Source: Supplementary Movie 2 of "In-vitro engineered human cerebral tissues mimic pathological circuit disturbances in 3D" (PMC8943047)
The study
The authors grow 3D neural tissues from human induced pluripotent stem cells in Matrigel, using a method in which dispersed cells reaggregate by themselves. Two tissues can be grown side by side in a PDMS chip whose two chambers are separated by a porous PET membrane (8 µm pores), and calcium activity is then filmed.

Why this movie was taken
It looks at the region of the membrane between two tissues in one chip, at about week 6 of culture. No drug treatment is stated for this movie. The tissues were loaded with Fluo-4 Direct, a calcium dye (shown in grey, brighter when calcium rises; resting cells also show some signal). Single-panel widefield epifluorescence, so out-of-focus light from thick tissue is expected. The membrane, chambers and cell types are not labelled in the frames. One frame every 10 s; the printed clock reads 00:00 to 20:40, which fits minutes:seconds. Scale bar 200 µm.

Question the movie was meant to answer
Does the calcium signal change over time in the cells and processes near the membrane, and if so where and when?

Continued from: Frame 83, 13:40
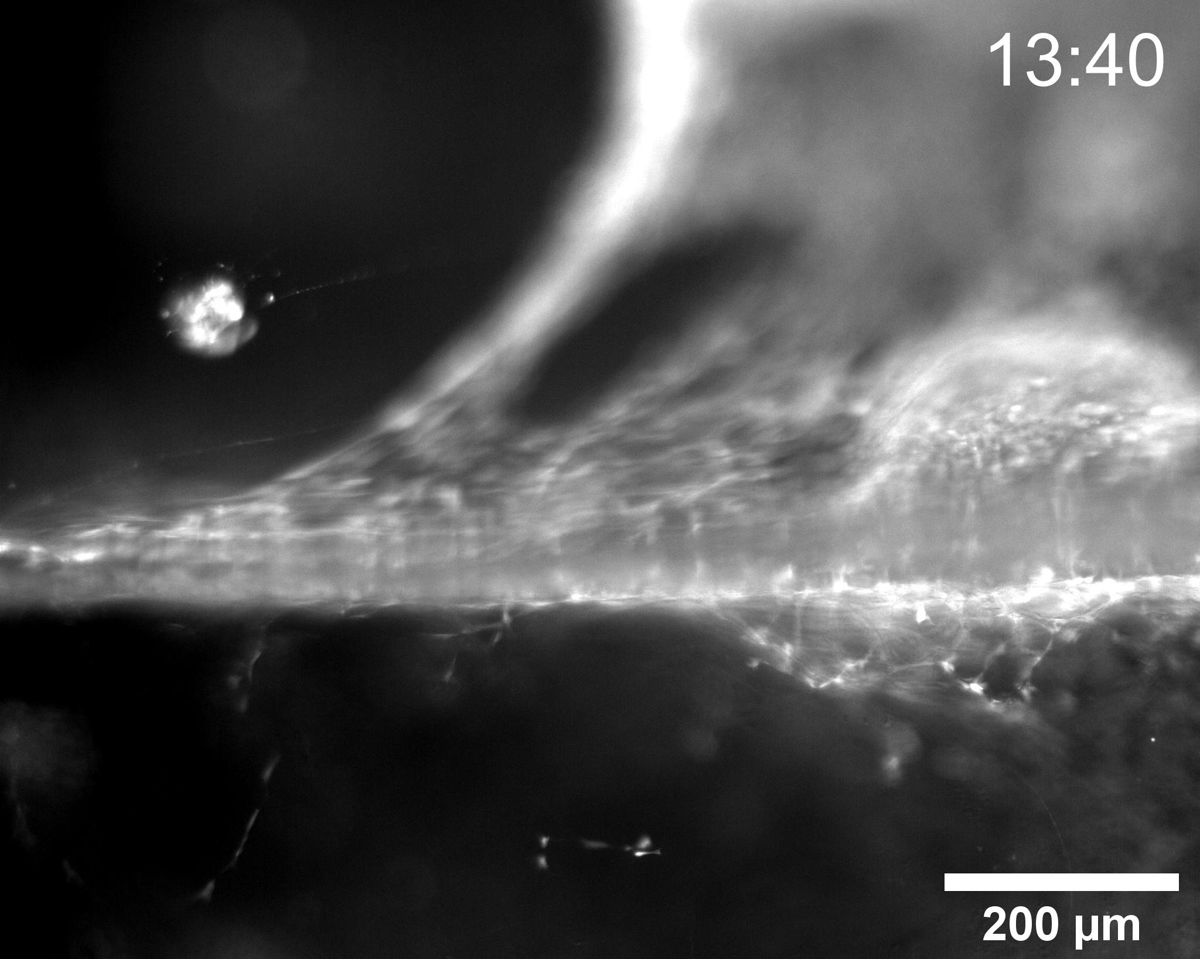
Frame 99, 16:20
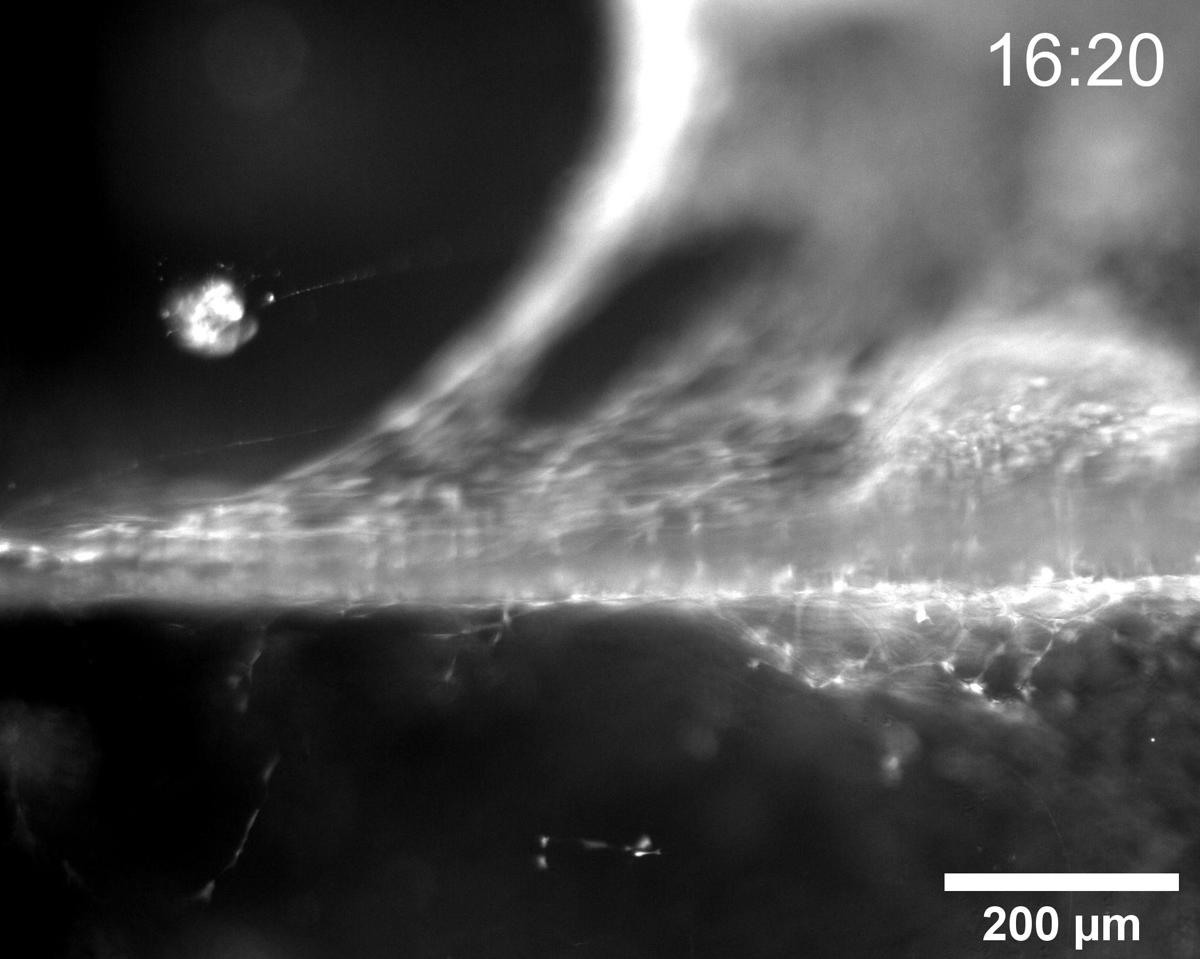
The cell at the thin end of the near-face tissue, beside the membrane, has its largest transient so far. It rises about 30% at 14:50 and falls over the next minute, a course that fits calcium entry or store release followed by pumping. In the same sample a group within the mound rises about 15%, but it lies some 850 µm away and nothing links the two, so this may be coincidence.

From about 16:00 a second kind of event begins. A blurred patch of near-face tissue at the thin end, about 90 µm across, brightens by some 12% by 16:20 and is still rising. It spreads over an area larger than one cell body, so it could be several cells gaining calcium together, or one bright cell out of focus. 

The isolated cluster changes too. Its long beaded process and the bright bead at its base stand out abruptly more from 14:40, and one lobe of the cluster gains about 10% by 16:20. Growth cannot explain this, because axons extend at about 25 µm per hour in other work (PMC6275320). A calcium rise in the cluster and its process, or a small local refocusing, would fit. No front moves along the process.

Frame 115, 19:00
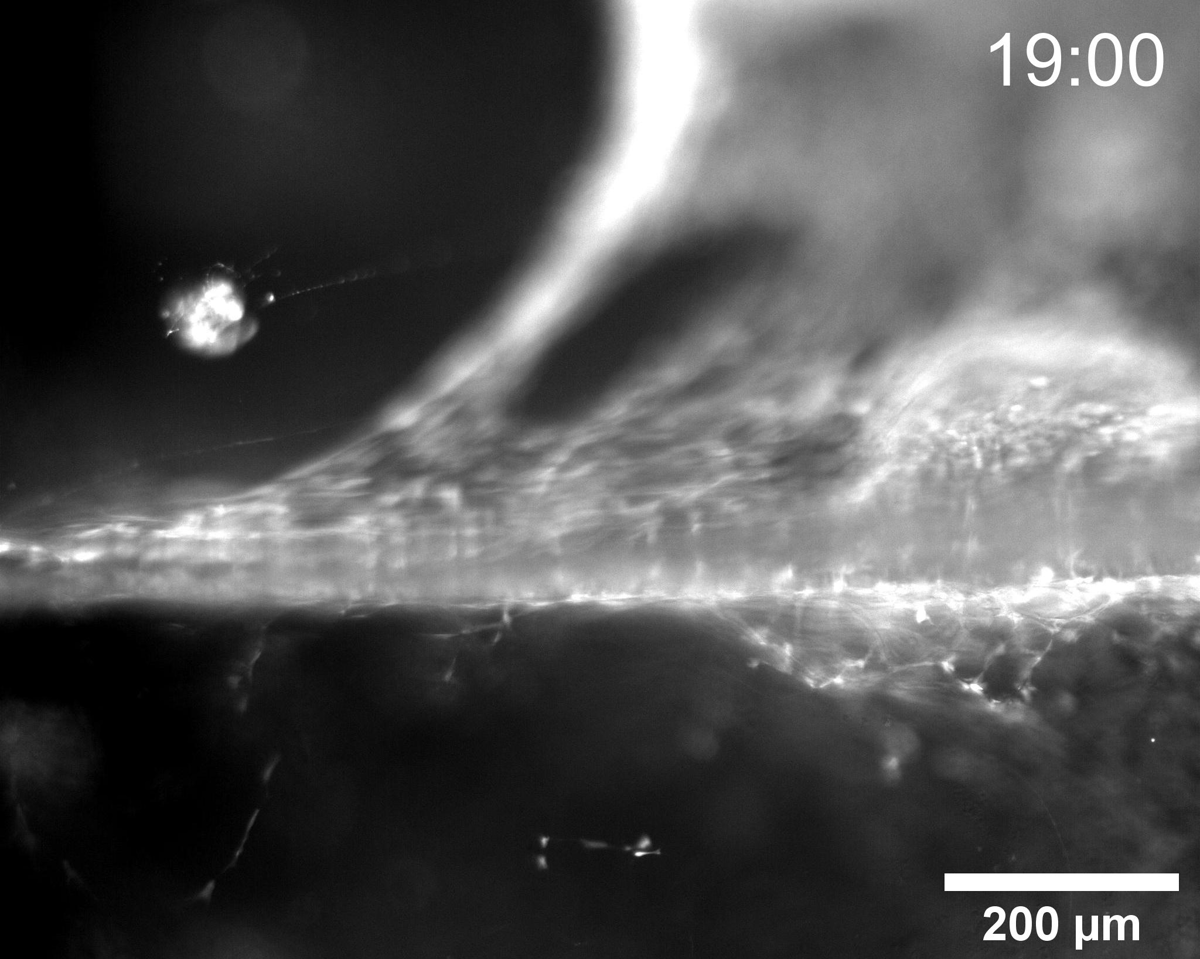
The near-face patch at the thin end of the tissue finishes its rise by 16:40, about 16% above its level at 16:00, and then stays bright to 19:00. A signal that steps up in under a minute and does not recover differs from the brief transients around it. Its cells may hold calcium high through sustained entry or failing pumps, as injured cells do, or a bright cell may have shifted behind the tissue. No wave leaves the patch. Elsewhere single cells still rise and recover: a mound body by about 10% near 17:20, and a far-face web body by about 13% at 18:50.

The isolated cluster reveals short, beaded processes on its upper face, which were only scattered dots at 16:20 and become clear between 17:10 and 17:40. Neurites cannot extend tens of micrometres in half a minute, so these already existed. The neighbouring beads and the long process stay in place and about as clear, so refocusing of the whole plane is unlikely. A small tilt of the cluster, or calcium or dye rising inside these processes, remains possible. The cluster body gains only a percent or two meanwhile, which gives no support for a signal sent from it.

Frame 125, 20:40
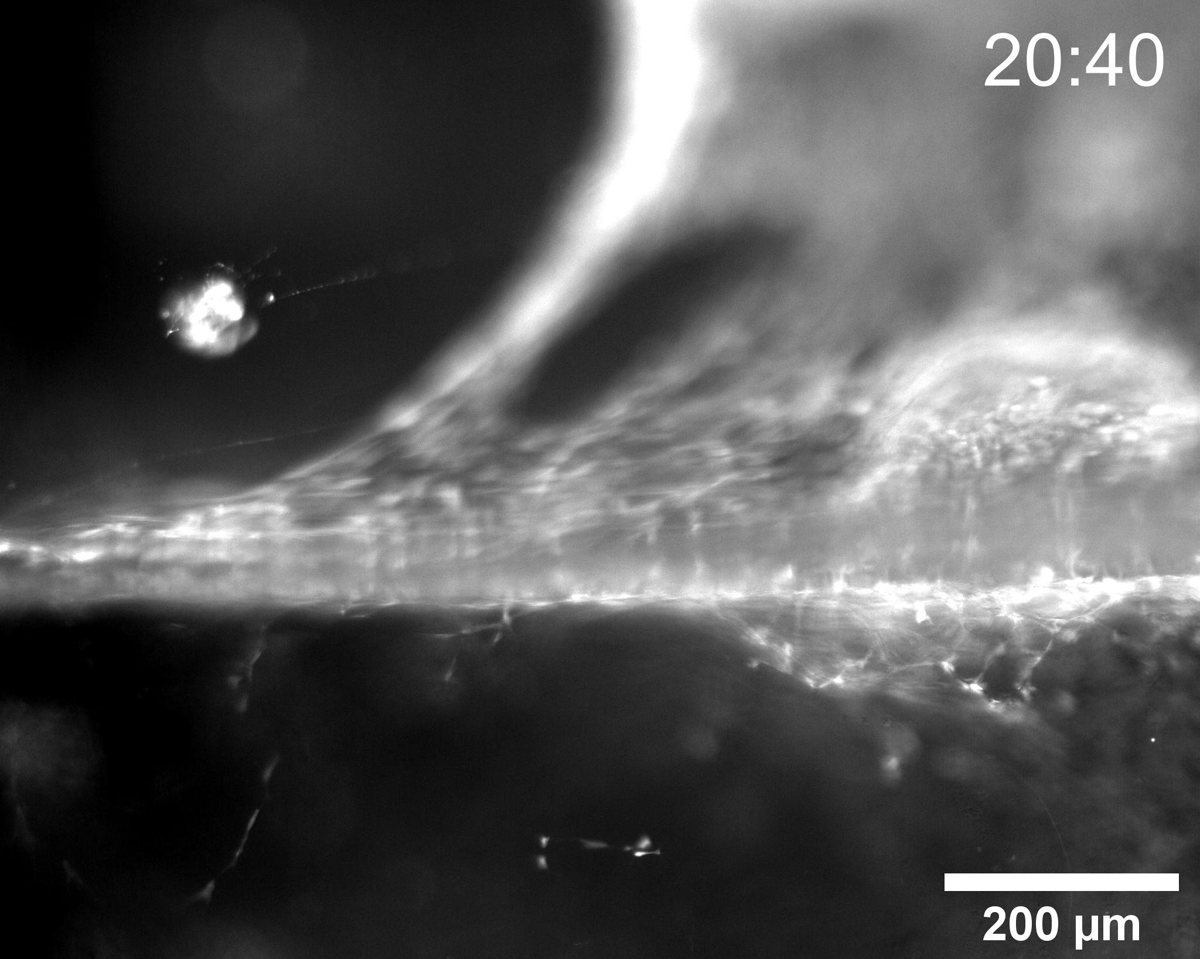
A group of mound cells ends the movie with a calcium transient. Between 20:10 and 20:30, the tissue just below a steadily bright body rises by about 18%, and it is still high at 20:40. The same place rose at 00:40 and 14:50, so this is probably a cell or small group that fires or releases stores repeatedly. The bright body itself, which barely changes, is a poor guide to activity. On the far face a spot at the membrane's edge rises about 9% at 19:50. The near-face patch stays bright, so its change is a lasting one. Part of the isolated cluster gains roughly 8% after about 19:50, with no front leaving it along its processes.

Over the whole movie, cells on both faces and streaks within the membrane band show repeated, mostly independent calcium transients on top of a slow brightening. The streaks that light from edge to edge fit active processes in pores. Activity at the membrane is therefore visible, but no event is seen leaving one tissue and arriving in the other, so coupling remains unproven here; fast signals could still fall between samples.

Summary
Human iPSC-derived neural cells have formed thick tissue on one face of what is probably the porous membrane, with a stout strand, aligned fibres and a cell-dense mound, and a sparser web of processes on the other face. Cells normally hold calcium low by pumping and store uptake, and Fluo-4 reports rises from channels or stores. Single cells on both faces show repeated rises, typically 10 to 30% and up to about 80% in one far-face cell, most lasting tens of seconds to a minute or two. Streaks within the band flash as well. The transients are mostly out of step, and no wave or field-wide burst follows.

Three slower changes lie beneath them. The whole field brightens in the first 40 s, and the mound then fades by about 10% from that peak by 08:20 before partly recovering. The strand, gel and far web brighten smoothly to the end, the upper strand by about 37% after the first minute. A near-face patch steps up by 16% between 16:00 and 16:40 and stays bright. The tissue keeps its shape throughout.

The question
Yes, the calcium signal changes near the membrane, repeatedly and in definite places. One streak in the band flashes at 00:40, 04:40 and 09:20; another at 02:20, 06:00 and, weakly, 10:00; a third at 11:00 and 12:20. The clearest of these light across the band, about 60 µm, within one sample. A cell at the thin end of the near-face tissue rises at 01:40, 07:40 and most strongly at 14:50. A spindle-shaped cell in the far gel rises at 01:00 and 06:50, and bodies in the far-face web, for example, at 03:30, 08:50, 11:20, 13:30 and 18:50. Mound cells rise throughout, including at 00:40, 14:50 and 20:30.

These events fit active neurites at, and probably through, the membrane. No event is seen to start in one tissue and arrive in the other, and at one frame per 10 s neither direction nor single spikes can be read. Functional coupling is plausible but not shown.

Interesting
1. Two band streaks each flash three times, about four minutes apart, but not together. They are probably separate neurites or bundles with their own slow cycle. They are about 13 µm wide, broader than an 8 µm pore, so the membrane may spread light from an active cell on its face. My confidence is high in the flashes, moderate in their being processes in pores. Confocal imaging with neuronal markers, and fast imaging while one tissue is stimulated with and without tetrodotoxin, would test this.

2. Many transients last tens of seconds, long for single neuronal spikes. They could be bursts, or store release in glia or progenitors. In brain slices Fluo-4 AM loads glia preferentially (PMC11727817), and in one rat brain nucleus it induced such spikes itself (PMC2835761). Genetically encoded indicators in neurons or glia would separate these. My confidence in cell type is low.

3. The near-face patch steps up after 16:00 and does not recover. Calcium overload in injured cells, sustained entry, or a bright cell shifting behind the tissue would all fit. My confidence is high in the change, low in its cause. A viability dye and z-stacks would test it.

4. The strand brightens more than the gel does, so spreading haze explains only part of its gain. Continued dye uptake or a slow calcium rise could supply the rest; a ratiometric indicator would tell them apart.

